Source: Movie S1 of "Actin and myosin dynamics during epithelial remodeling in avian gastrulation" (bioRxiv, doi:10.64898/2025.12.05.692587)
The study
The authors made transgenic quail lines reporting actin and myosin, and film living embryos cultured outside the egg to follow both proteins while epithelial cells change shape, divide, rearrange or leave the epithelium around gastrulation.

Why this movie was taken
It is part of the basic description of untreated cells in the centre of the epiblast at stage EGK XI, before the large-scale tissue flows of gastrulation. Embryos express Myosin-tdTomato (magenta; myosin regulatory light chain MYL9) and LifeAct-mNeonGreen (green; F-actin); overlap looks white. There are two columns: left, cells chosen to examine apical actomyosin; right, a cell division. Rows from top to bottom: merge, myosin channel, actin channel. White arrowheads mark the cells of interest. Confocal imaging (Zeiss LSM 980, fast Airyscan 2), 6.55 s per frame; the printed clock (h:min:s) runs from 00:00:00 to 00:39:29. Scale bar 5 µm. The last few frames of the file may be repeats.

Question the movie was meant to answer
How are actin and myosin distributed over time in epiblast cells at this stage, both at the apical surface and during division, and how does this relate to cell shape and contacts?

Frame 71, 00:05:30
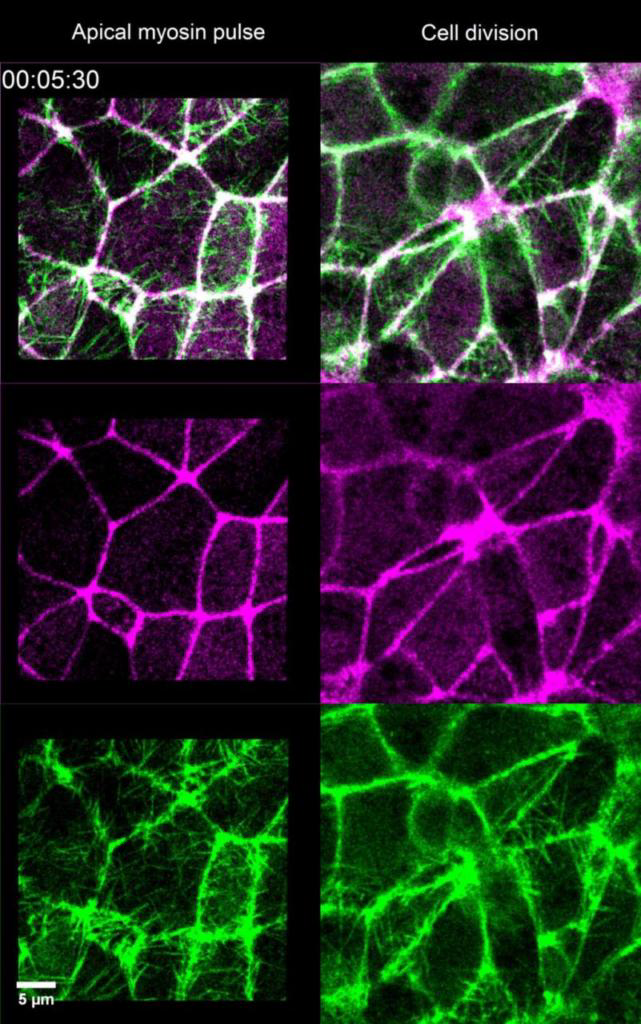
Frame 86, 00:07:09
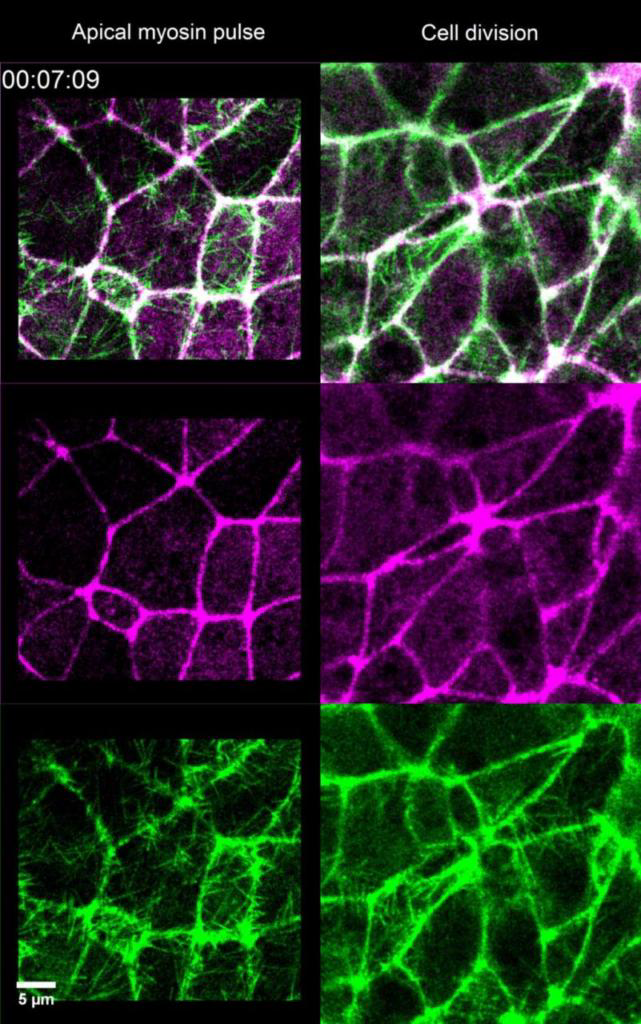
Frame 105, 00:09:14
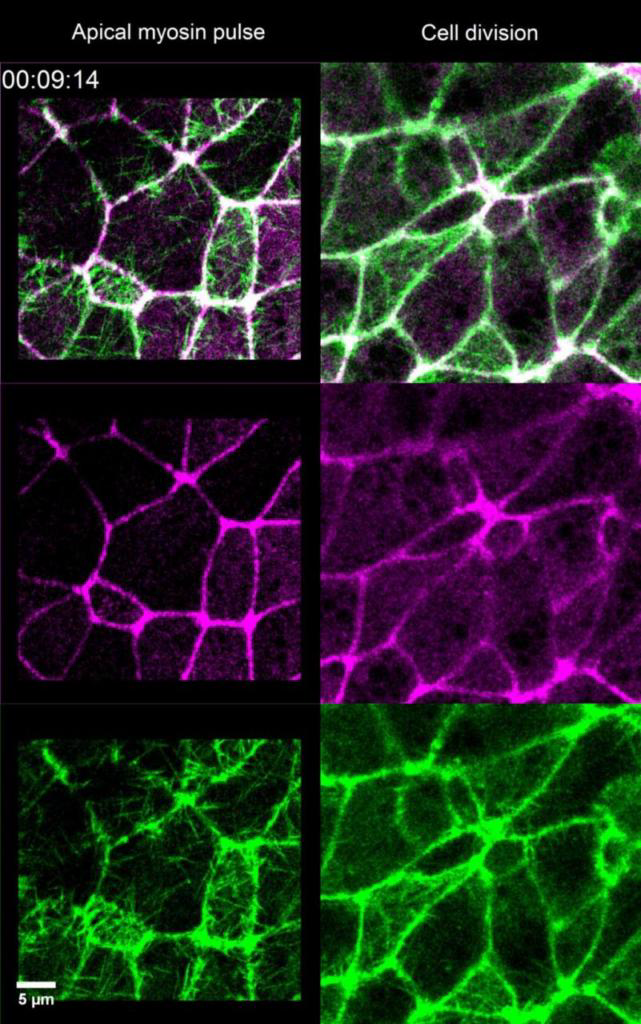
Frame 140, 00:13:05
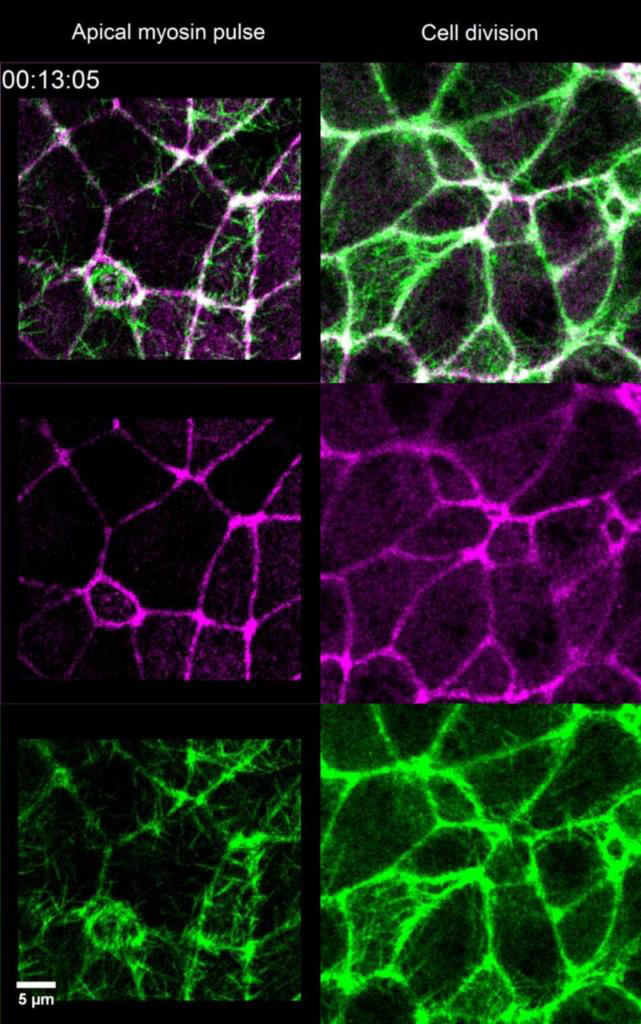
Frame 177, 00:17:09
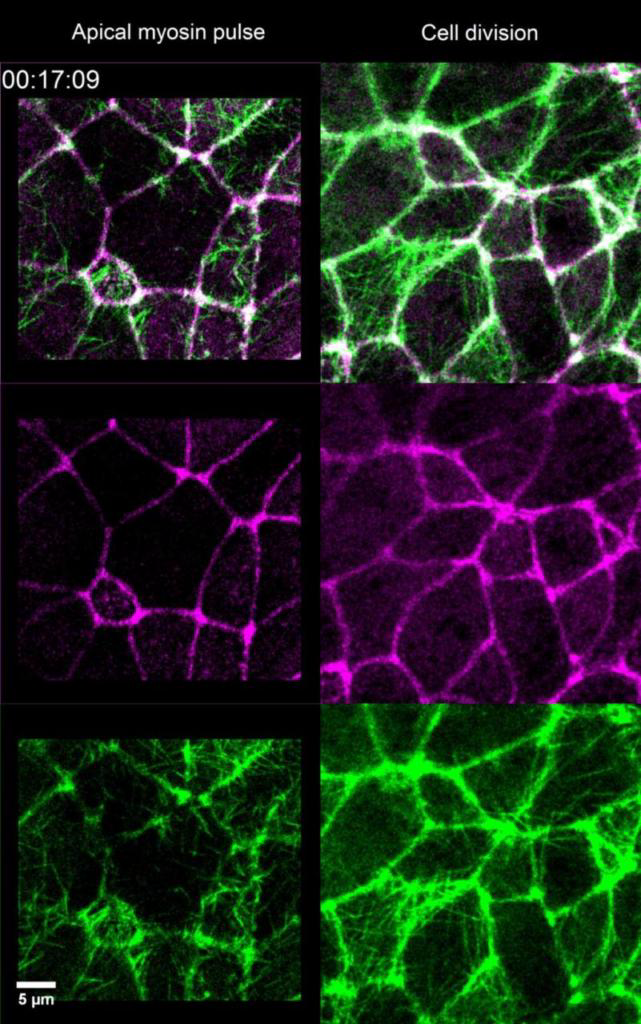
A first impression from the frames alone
The two cells squeezed at the furrow flanks become the pair that join and separate the probable daughters. Frames: the furrow flanks merge into one myosin mass by 05:30. A lens-shaped cell on one flank then re-opens from a slit, and by 13:05 it shares a 3-4 µm contact with the neighbour from the other flank. The daughter-like profiles lie about 4 µm apart by 23:39 and about 8 µm by the end. Established: division-mediated intercalation is known in chick epiblast. Inference: ring closure may choose the intercalating pair by bringing opposite flank cells together, with the ring remnant acting as the seed of the new junction. The remnant goes from one knot to two myosin clusters joined by a contact, which fits this. Lineage is not proven.

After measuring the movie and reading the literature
Furrow-flanking neighbours meet between separating daughter cells
In the one quail epiblast division that could be followed, two neighbours on opposite sides of the cleavage furrow met where the ring closed and then parted the two daughters, a single example of a rearrangement already known in bird embryos.

What is missing comes first. The claim that the ring chooses the joining pair needs several tracked divisions, a way to tell ring myosin from neighbours' myosin, and a local perturbation. None could be run on these files. The evidence is one division of one scorable.

When an epiblast cell divides, its ring pulls the junctions of neighbours on both flanks towards one point. The first reader noticed that, in Movie S1, neighbours on opposite flanks later stand between the daughters. This holds up in the pixels.

Tracking outlines from frame 21, I found the mother bordered by a lens-shaped cell on one side and by an upper neighbour and its right-hand companion on the other. The two furrow myosin masses lay on the lens contact and on the corner shared by those two right-hand cells. They fused at about 5 min. Daughter contact was gone by frame 98. A lens-upper-neighbour contact appeared inside the knot at frames 98-104, reached 25 px at 13 min and 84 px at the end, while the daughters' centres moved from 52 to 161 px apart. The course was uneven: the contact shrank to about 20 px around frames 245-275, the daughters' edge gap fell as well as rose, and the image dims badly between about frames 260 and 340. The topology is firmer than the lengths. The authors' dots in Fig. 2C support the daughters' identity. Micrometre values are uncertain, since the movie legend gives a 5 µm bar and the figure 10 µm.

The interpretation is only partly supported. Gathering of opposite-flank cells by a closing ring is close to a geometric necessity. It did not fix the pair: two candidates sat at the right pole, and at frame 98 the lens cell's contact with the losing one was the longer, within a partly clipped knot. The new contact was first or second most myosin-rich of 17-18 until frame 185, then became ordinary. This fits inherited furrow myosin, but equally remodelling-junction myosin in neighbours. The remnant split into several clusters, not a clean pair, and partly re-merged.

No repeat could be scored. S7 is too coarse, and one S8 division is ambiguous and might be a counter-example.

The source paper reports that daughters intercalate between neighbours here, with myosin rising on neighbouring junctions, citing earlier work. The nearest paper I opened, a review, describes chick cells intercalating between daughters after rounding loosens contacts. What remains is the flank identity of the pair in one quail division; the original chick paper and the key Xenopus junction paper could not be read. I judge this a correct single example of a known behaviour.

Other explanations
1. Active selection or seeding of the new contact by ring-derived myosin (about 8%). For: highest or second-highest myosin at L-U in frames 110-185. Against: no perturbation; myosin cannot be assigned to ring or neighbour cortex; clusters do not resolve into a stable pair; late in the movie signal falls while the contact lengthens, in poor focus.
2. Tissue strain or lens-cell re-expansion chooses the pair, independently of the ring (about 25% as a contributing cause). For: L's area rises more than fourfold, and other contacts are also gained or lost (D2-U, D2-UR, L-R). Against: L-U contact starts in the knot.
3. Misidentified daughters or a focal-plane illusion (about 4%). Against: both channels show the same outlines and the authors mark the same profiles. For: rounded subapical bodies beside the apical outlines at frames 62-86; faint daughter boundaries.
Contributing causes overlap, so these do not sum to 1.

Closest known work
Nearest opened: PMC7511600 (Serrano Nájera and Weijer 2020; passages), summarising Firmino et al. 2016 in chick: mitotic rounding reduces contact with neighbours, facilitating other cells intercalating between the two daughters after cytokinesis. Same: avian epiblast and outcome. Left as new: only that, in one quail division, the two cells that met came from opposite furrow poles, with the first contact inside the furrow knot. Firmino 2016 itself was not found by search and not read, so even this may be in print.
PMC5361196 (Xenopus tension sensor; passages opened): ring constriction deforms junctions and leads to new junctions between daughters and neighbours. No pair choice in the passages read.
PMC5884674 (Higashi 2016, junction remodelling during cytokinesis): attempted, not in the open collection. A lead only.
PMC12324399 (not opened, abstract opening only): transient rosettes and neighbour reorganisation in mitosis, but basal, in a vertex model and intestinal organoid.
PMC6562445 (not opened, abstract opening only): neighbouring midwife cells crossing the furrow, in Dictyostelium.

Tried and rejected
Movie S7, 24 transient myosin-bright spots followed over 11 frames: 0 of 24 scorable; cells are roughly 20 px wide with compression, many spots persist, and neighbour identity cannot be read. Movie S8, early division at the top of the field: furrow masses merge by 03:19 and daughter-like profiles open left and right; at 36-43 min two bright points are joined by a short line between left and right profiles. If that line is a daughter-daughter contact, this division is a counter-example; I could not tell, so it is counted neither way. S2: no division identified in the six frames viewed. Tracking of 'two remnant clusters' did not give a stable pair. A contact gain/loss control in non-daughter cells from 200 to 378 was uninformative because of the poor-focus period and image-edge cells.

